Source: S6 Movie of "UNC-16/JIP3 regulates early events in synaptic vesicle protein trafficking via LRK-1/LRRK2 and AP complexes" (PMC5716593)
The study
The authors use living C. elegans to ask how synaptic vesicle proteins are sorted into transport carriers in the neuronal cell body and sent along the neuronal process. They compare wild type with mutants in several trafficking genes, mainly by time-lapse imaging of tagged proteins and kymographs.

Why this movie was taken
It shows the process of a PLM neuron (a touch receptor neuron) in an L4 animal carrying the unc-101(m1) mutation. UNC-101 is the mu subunit of the AP-1 adaptor complex. The single grey channel is GFP::RAB-3, a marker of synaptic vesicle protein carriers. Worms were anaesthetised with levamisole and imaged on a spinning disc microscope at 100X. The caption gives 5 frames per second for 3 min, but the file has 420 frames (84 s at that rate), so the real time span is unsure. One panel; no clock, scale bar or labels are visible in the frames supplied, and left-right orientation is not stated.

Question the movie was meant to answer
In this mutant, what do the GFP::RAB-3 carriers in the PLM process look like, and how do they behave over time?

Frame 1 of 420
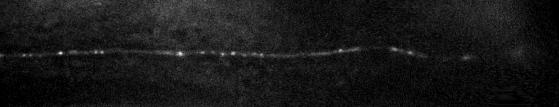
The PLM touch receptor neuron has its cell body in the tail and sends a long, thin process forward along the body wall, so presynaptic material made in the soma must be hauled a long way to its synapses. From other work, synaptic vesicle proteins leave the Golgi in membrane carriers, the kinesin UNC-104/KIF1A moves them outward along microtubules, and dynein brings some back. AP-1 works upstream, at the Golgi and endosomes, choosing which cargo enters which carrier. Losing its mu subunit UNC-101 therefore tests whether faulty sorting in the soma changes the carriers that reach the process, in size, content or motor recruitment.

In this mutant, RAB-3-bearing membranes do enter the process: GFP::RAB-3 marks discrete puncta of unequal brightness, one much brighter than its neighbours and several in short rows. The brightest could be a large carrier or several vesicles paused together, which one frame cannot separate. Fainter signal joins the puncta, probably from soluble RAB-3 or carriers too small or crowded to resolve. Toward one end the neurite fades to an isolated spot, probably because it leaves the focal plane rather than lacks cargo. Which carriers move, and in which direction, is still unknown.

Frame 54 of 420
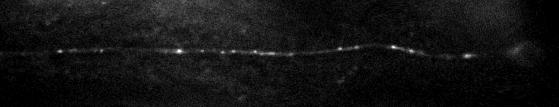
Transport in this AP-1 mutant neuron is a mix of parked and moving cargo. Most GFP::RAB-3 puncta, including the brightest, hold their places, so these membranes are probably paused or captured along the microtubules. Between them, an elongated RAB-3-bearing stretch just beyond the middle cluster shifts step by step toward that cluster and now adjoins it. It could be one long or tubular carrier, or a small convoy of vesicles.

Near the bend, brightness passes from one fixed punctum to an intermediate spot and then to the next punctum, in the same direction, as expected if a carrier is passing through these sites; with sparse sampling, this is less certain. So losing UNC-101 does not abolish motor-driven movement. If the blurred glow beyond the neurite's end is the soma, both movements are outward, probably by UNC-104.

The neurite sharpens near that end and fades at the other, which supports the earlier focus explanation.

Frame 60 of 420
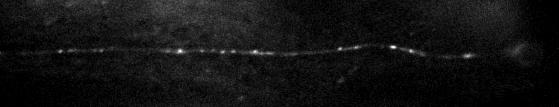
The RAB-3 carriers are mostly held in place over these few frames. The elongated stretch that had been advancing pauses at the edge of the middle cluster: its rear edge hardly moves, after a steady approach. Its visible part becomes shorter and weaker, while the fixed punctum it touches, dimmer at first, becomes brighter than before in the last two frames. Either the front of the carrier is sliding in beneath that punctum, or some vesicles have moved into the site; this interval cannot separate a flexible tubular carrier from a convoy.

The isolated spot beyond the stretch broadens and becomes faint, and its peak shifts slightly back toward the presumed soma. It is probably a small carrier wavering in place, perhaps between outward and inward motors or on a loose tether. A faint punctum also becomes clearer within the middle cluster, where a small carrier may have paused.

The brightest punctum and those near the bend keep their positions, so pausing at shared sites still dominates. Without a wild-type comparison, this cannot be attributed to loss of UNC-101.

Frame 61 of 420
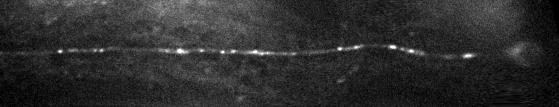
The RAB-3 carriers show no clear movement in this single-frame step. The brightest punctum, the rows on either side of it and the puncta near the bend all keep their positions, as expected for membranes that are paused or captured. The signal rises everywhere, including in the surrounding tissue and the rounded glow beyond the neurite's end, so this is an exposure or display change, not new RAB-3 arriving.

The stronger signal does make dim cargo easier to see. Faint RAB-3 runs almost continuously between the puncta, which fits the earlier idea of soluble protein or small, unresolved carriers. The brightest punctum has a clearer shoulder on the side facing that glow, and a short, uneven stretch lies on its other side. Both were already faintly present, so neither is a new arrival. They suggest that this site probably holds several neighbouring membranes, although one irregular carrier could account for the punctum and its shoulder.

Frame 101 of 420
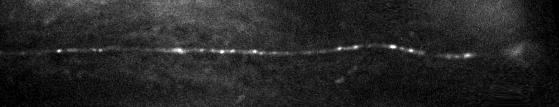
The pause at the edge of the middle cluster was temporary. An elongated RAB-3-bearing membrane emerges on the far side of that punctum, bridges the gap to the next one, detaches behind and reaches the following gap, before merging with the parked signal. It follows on directly from the stretch that had paused there, so it is the same carrier.

Its front and rear advance together while the punctum it crosses stays put, so moving cargo can slip past parked membranes rather than being blocked. It stays about five times as long as a parked punctum and covers roughly its own length every 22 frames. That coherence fits a long, tubular carrier or tightly grouped vesicles.

The isolated spot behind it also makes net progress outward, but with short inward reversals, so this smaller carrier is not held steadily by one motor; dynein or a loose tether could pull it back. Near the presumed soma, RAB-3 signal builds up on the outward side of the terminal punctum, perhaps a carrier leaving it. If that glow is the soma, net movement is outward, as expected for UNC-104. Most other puncta remain parked.

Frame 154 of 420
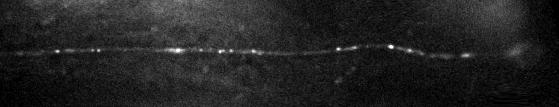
The AP-1 mutant neuron again carries an elongated RAB-3 membrane past parked cargo. It emerges beyond an inner punctum of the middle cluster, detaches from it, then spans the gap to the brightest punctum. Its rear edge keeps advancing until the band merges with that punctum and the gap empties. This is the carrier followed earlier, moving in the same direction, outward if the glow is the soma. Its gradual progress, without long stalls, suggests continued motor engagement. Its coherence again fits a tubular carrier or tight convoy. Whether it fuses with the brightest punctum, pauses there or passes beneath its glare is unresolved.

The small carrier behind it reaches the punctum where the elongated one had paused, lingers only briefly, then runs quickly through to an inner punctum of the middle cluster. So that site delays cargo rather than holding it. Near the presumed soma, a dim stretch lingers on the outward side of the terminal punctum, then separates and moves outward, strengthening the earlier hint of a departing carrier. The paired puncta farther out stay parked.

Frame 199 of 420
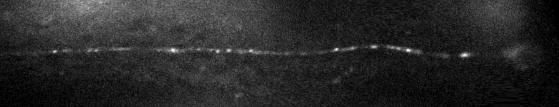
The elongated RAB-3 carrier clears the site of the brightest punctum, settling the question left open when the two merged. A band emerges on the outward side, detaches, and advances at a fairly even pace toward the paired puncta, whose inner side it has nearly reached. The brightest punctum stays behind as a compact spot, so its membranes are probably held there separately while moving cargo slips past. The even progress fits continuous engagement by an outward motor, probably UNC-104, if the glow is the soma. The band becomes dimmer, so some vesicles may have been left behind, although focus could contribute.

Near the bend, a bright punctum that had been parked restarts: it first stretches outward, then leaves its site and appears as a separate spot farther along, well beyond the slight shared drift of the other puncta. Parking can therefore be reversible in this AP-1 mutant, perhaps through motor re-engagement or release from a tether. No clear inward run is seen.

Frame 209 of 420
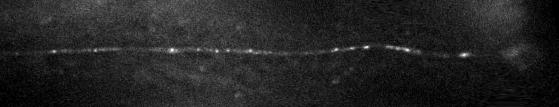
RAB-3 cargo continues outward at two places in this AP-1 mutant neuron, assuming the glow is the soma. The punctum that restarted near the bend is still travelling: it moves away from the stretch behind it in small, same-direction steps, the last being among the largest, while the brightest and terminal punctum barely shift. Its parked state has therefore truly ended, and sustained movement suggests a re-engaged motor, probably UNC-104, rather than a brief wobble on a tether. It stays compact, so it travels as a single carrier or a tight cluster.

The elongated carrier closes the remaining gap to the paired puncta. Its rear edge follows its front, and it now adjoins the inner punctum of the pair, which stays put. The outer partner dims and smears; its membranes may be dispersing or leaving, but nothing can be tracked away and focus could contribute. Whether the carrier will pass or stall here is still open.

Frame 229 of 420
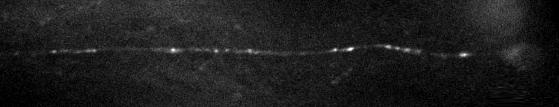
Two outward carriers in this AP-1 mutant neuron meet parked membranes with different results, assuming the glow is the soma. The elongated RAB-3 carrier does not stall at the inner punctum of the pair: its rear edge draws steadily up to that site, emptying the region behind, while the stretch between the partners brightens. Most of its membrane has therefore probably passed the inner punctum, as it did at earlier sites. The outer partner is still in place, which weakens the earlier suggestion that it was dispersing or leaving.

Near the bend, the restarted punctum closes on its parked neighbour, merges with it as that site brightens, then slows to almost no movement. Its run has ended, at least for now, at an occupied site. Motor disengagement or capture by a shared tether could explain this; fusion is possible but unresolved.

The brightest and terminal puncta stay parked, and no clear inward run appears.

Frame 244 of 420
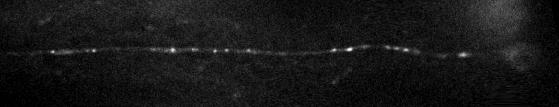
A second elongated RAB-3 carrier crosses the bend while the first keeps going. A dim band, about half as long as the first carrier, detaches outward from the puncta at the soma side of the bend and advances steadily toward the bright pair. It can be followed back to the stretch that left the terminal punctum, which makes it a fresh departure from the soma side. Long carriers are therefore not a single event in this AP-1 mutant neuron.

The first carrier completes its passage of the inner punctum of the far pair. Its rear edge detaches, a gap opens behind it, and the band closes up against the outer partner, while the inner punctum stays behind as a compact spot. Whether the outer site captures it is still open.

Between the middle cluster and the brightest punctum, a dim RAB-3 spot draws outward to a faint neighbour. That site then becomes brighter and longer, mainly outward, so some membrane may be starting out again; fusion cannot be separated from overlap.

The presumed soma shows as a ring around a darker centre, as expected for cytoplasm around a nucleus, supporting the outward assignment. No inward run is evident.

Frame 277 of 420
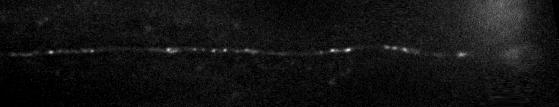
The first elongated RAB-3 carrier is not captured at the outer site of the far pair. It emerges on the outward side of that punctum, still touching it at first, then its rear edge detaches and the whole band moves on into the dim distal neurite at a fairly even pace. The outer partner stays behind as a compact spot, so sustained outward engagement, probably by UNC-104, remains the simplest explanation in this AP-1 mutant.

The second, shorter band reaches the bright pair outward of the bend, merges with its soma-side member, then fills the space between the partners as it draws toward the outer one. It too seems to slip through an occupied site. Ahead of it, a small RAB-3 spot leaves the outward side of the pair, halts, and drifts slightly back inward, so this small carrier lacks steady outward drive.

A small carrier from the faint site inward of it reaches the brightest punctum, which then dims, broadens and shows two unequal parts. This supports several neighbouring membranes there, although focus may contribute. The terminal punctum stays parked, and no long inward run appears.

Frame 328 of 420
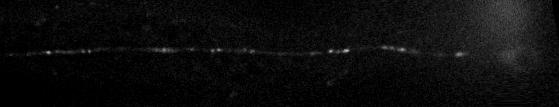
The first elongated RAB-3 carrier completes its run through the visible neurite. The band slides outward to the distal limit of the field early in this interval, within about ten frames, with only faint signal left where it had been. It was not captured at any parked site it crossed, so its exit supports lasting outward motor engagement in this AP-1 mutant.

Near the bend, the second, shorter band comes out on the outward side of the bright pair, then slows until it hardly moves beyond the slight shared drift, while both partners keep their places. It has passed two occupied sites but now stops in a stretch without a bright punctum, so stopping does not need a visible parked membrane; a microtubule end or a tether could explain it.

A small, faint carrier leaves the area of the brightest punctum and runs outward to the far pair, more than twice as fast as the elongated band. Long carriers are therefore not the fastest here, perhaps because of drag or differing motor teams.

The brightest punctum stays compact for most of the interval, then broadens into a row of weaker spots. Its membranes may be spreading apart, but the whole image dims then. The terminal punctum remains parked, and no clear inward run appears.

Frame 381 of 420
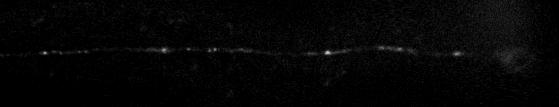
Parked cargo restarts once more in this AP-1 mutant neuron. In the bright pair of RAB-3 puncta just outward of the bend, the soma-side member holds its place at first, then leaves and moves outward. The gap shrinks in small steps until the two merge. The outer partner shifts only with the slight shared drift, so the closing gap is real transport. The combined site becomes the brightest in the neurite even as the whole image dims, as expected if the membranes pool there. The slow, one-way approach fits re-engagement of an outward motor, probably UNC-104, with drag or intermittent attachment. Fusion, docking and overlap cannot be separated.

The formerly brightest punctum, farther out, recovers a compact peak and keeps it, so the earlier suggestion that its membranes were spreading apart now looks wrong; focus or dimming is likelier. The terminal punctum and far pair remain parked, and no clear inward run appears.

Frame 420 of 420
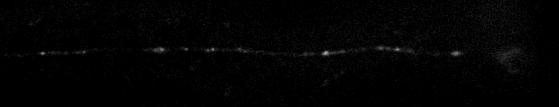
RAB-3 transport in this AP-1 mutant neuron is now mostly at rest, with no clear outward or inward run. The site just outward of the bend, where two puncta merged, stays a single compact spot, so the newly arrived membranes have been held there rather than passing through. Stable docking or fusion therefore becomes more likely than brief overlap, though neither is resolved. The shorter elongated carrier also stays where it stopped, outward of that site. The terminal punctum, the puncta at the bend and the far pair move only with the slight shared drift.

The formerly brightest punctum broadens, briefly sharpens, then broadens again with its peak slightly farther outward. A membrane may be starting to leave, but focus could explain this and nothing separates. The image is very dim by now, so faint runs could be missed.

Across the movie, the mutant neuron keeps many RAB-3 membranes parked but still sends two elongated carriers outward past them, along with small carriers that pause and sometimes step back.

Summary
The PLM neuron makes RAB-3-bearing membranes in its soma and motors carry them outward along the process; from other work, UNC-104/KIF1A does this. The soma is probably the ring-like glow beyond the terminal punctum. Times below assume 5 frames per second, so are uncertain.

In this AP-1 mutant, most bright GFP::RAB-3 membranes stayed parked as compact puncta. One elongated carrier, about five times as long as a parked punctum, moved outward throughout its visible run. It paused briefly at the middle cluster near 12 s, passed the brightest punctum between about 30 and 36 s and the far pair between 42 and 55 s, and left the field by about 57 s, leaving the parked puncta behind. It can be followed without a break. A second, roughly half as long, gathered outward of the terminal punctum from about 16 s, left near 28 s, crossed the bend by about 50 s, passed the bright pair and stopped beyond it by about 66 s. Near the bend, a parked punctum restarted near 37 s and joined its neighbour by 45 s; another slow approach ended in a merger by 75 s. Small carriers also moved, one more than twice as fast as the long one, and some made short inward steps. By 84 s transport was mostly at rest.

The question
GFP::RAB-3 carriers in the mutant PLM process are of two visible kinds: compact puncta, mostly parked but able to restart, and at least two elongated, possibly tubular carriers that move outward past them (first: frames 1–288; second: about frames 80–330). Restarts and mergers near the bend appear in frames 183–222 and 338–373. Inward movement was limited to short reversals of small spots, although brief or dim runs could be missed. Losing UNC-101 does not prevent RAB-3 membranes from entering the axon or moving.

The paper's wild-type PLM movie of GFP::RAB-3 shows only short moving spots, none longer than about half the first carrier here, so the long shape probably reflects the mutation; later work also reports longer synaptic vesicle protein carriers in unc-101 mutants (PMC11081264). It is not unique to AP-1 loss: the unc-16 mutant movie has similar long bands. Parked puncta are also common in wild type, so parking alone cannot be blamed on losing UNC-101. Inward runs are easier to find in that wild-type movie. This compares one animal of each kind, with uncertain scale and different image quality.

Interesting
1. The elongated carriers repeatedly pass parked membranes, which remain as compact spots. Their motors may switch microtubules, or several motors may share the load. I am fairly sure of the passing, but not of the mechanism. Two-colour imaging with labelled microtubules or UNC-104, or photoactivating the carrier, would test it.

2. The first carrier keeps its length over a run of about fifteen times that length, though its signal dims at times. This could mean incomplete fission at the Golgi or endosomes, or a tight convoy. Confidence is high for coherence and low for tubularity. Correlative electron microscopy, length measurements in many animals and UNC-101 rescue would help.

3. Moving puncta join parked ones near the bend and then stay, suggesting a local capture site, yet the second elongated carrier slips through the same pair. In worm motor neurons, synaptic vesicle carriers often pause at microtubule ends, where others pass by (PMC7873188), which could explain both outcomes. I am fairly confident in the mergers, less so in capture; fusion and overlap remain possible. Kymographs from many animals, photobleaching the site, and mapping microtubule ends could distinguish these explanations.

